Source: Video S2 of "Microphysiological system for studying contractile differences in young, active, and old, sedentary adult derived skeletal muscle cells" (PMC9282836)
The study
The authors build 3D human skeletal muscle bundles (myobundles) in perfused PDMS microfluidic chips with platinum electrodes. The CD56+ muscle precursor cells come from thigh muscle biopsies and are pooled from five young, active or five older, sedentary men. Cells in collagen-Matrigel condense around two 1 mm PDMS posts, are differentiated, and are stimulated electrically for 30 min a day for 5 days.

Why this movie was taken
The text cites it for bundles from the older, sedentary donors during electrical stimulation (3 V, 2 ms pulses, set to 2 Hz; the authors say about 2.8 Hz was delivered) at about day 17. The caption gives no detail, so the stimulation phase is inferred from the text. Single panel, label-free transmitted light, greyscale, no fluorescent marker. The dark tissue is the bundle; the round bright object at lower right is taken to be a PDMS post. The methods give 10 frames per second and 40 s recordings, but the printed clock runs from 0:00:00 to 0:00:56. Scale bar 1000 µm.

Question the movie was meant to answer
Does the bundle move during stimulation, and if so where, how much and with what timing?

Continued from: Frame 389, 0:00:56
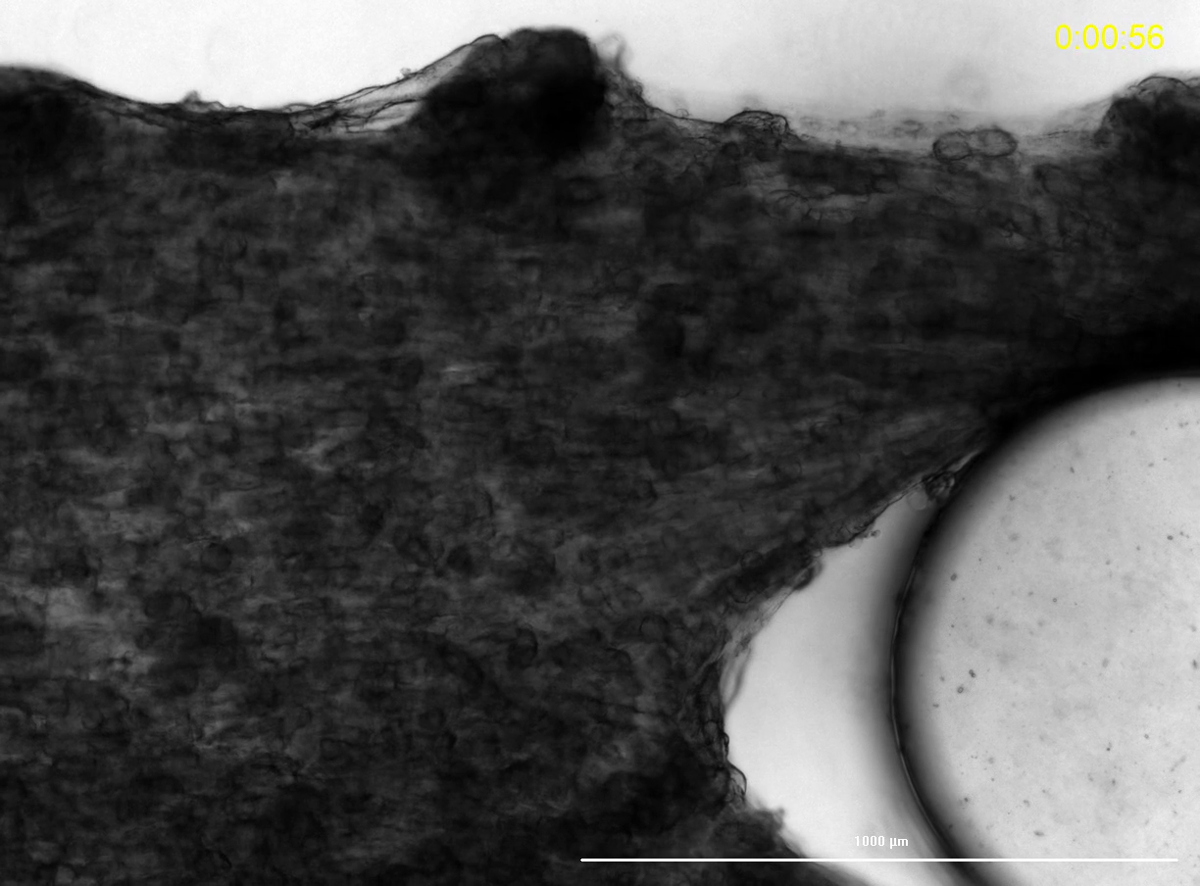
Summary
The bundle behaves as coupled, anchored muscle: many myotubes shorten almost together, then the tissue returns to a stable resting position. In general, each pulse depolarises the membrane and Cav1.1 opens RyR1 to release calcium (PMC6053751); SERCA then clears it. None of this was imaged. In each twitch the freer tissue moves about 8–10 µm inward, and the outer margin slides a similar distance away from the post. The inward stroke takes under a fifth of the cycle, the return about twice as long, and the tissue rests for about 40% of it. This asymmetry identifies the inward state as the twitch.

Amplitude holds for more than 100 twitches, and the resting position creeps inward by only about 2 µm, mostly in the first 12 s. The apparent inward shift and irregular rhythm between about 48 and 54 s are recording damage: the picture breaks into blocks, the clock is stuck and then garbled, and frames are missing. A small inward creep of 1–1.5 µm just before it is too close to the damage to interpret. The earlier rest position returns as soon as the picture recovers.

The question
Yes, the bundle moves. Tissue far from the visible post moves most, usually 8–10 µm and up to about 14 µm at the far outer margin; the inner margin beside the gap moves about 3–4 µm, tissue on the post 1–2 µm, and the post not measurably with the twitch.

Twitches recur every 3.57 frames: 2.0 Hz by the printed clock, 2.8 Hz at 10 frames per second, so the set and reported rates may be one rhythm on two time bases. The paper's other bundle video has the same rhythm to within about 0.2%, with a swing of only about 0.5–1 µm. Two separate bundles sharing one rate strongly favour a common external pacemaker, and human myobundles elsewhere rarely contract spontaneously beyond two weeks of differentiation (PMC4337710). No pulse marker or unstimulated interval proves it here, and displacement does not measure force.

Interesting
1. The bundle swings about its anchor more than it visibly shortens. Inward motion is similar from outer margin to midline and fades toward the post, while deep tissue lengthens by only about 0.25% along the bundle. The shortening that drives this is probably partly out of view, or unequal across the bundle. High confidence in the motion, low in the source. Imaging both posts and the whole loop would locate it.

2. Strain is patchy along the outer margin. During a twitch it shortens by about 1% between the two dense aggregates far from the post and stretches by about 1.5% between the nearer aggregate and the post. Stronger or better-aligned myotubes may be stretching weaker, matrix-rich tissue near the anchor; bending and three-dimensional tilt could contribute. Moderate confidence in the pattern. Strain mapping followed by staining for sarcomeric actinin and collagen in the same bundle would test it.

3. Older-donor muscle rests between twitches throughout. Displacement falls by half in about 100 ms by the clock, and by about 90% in 200 ms, suggesting that calcium clearance keeps pace with margin to spare at this rate. Low to moderate confidence, because recoil also sets the return and force could decline unseen. Faster imaging with calcium and force at rising frequencies, with partial SERCA inhibition and young-donor bundles, would test the reserve.

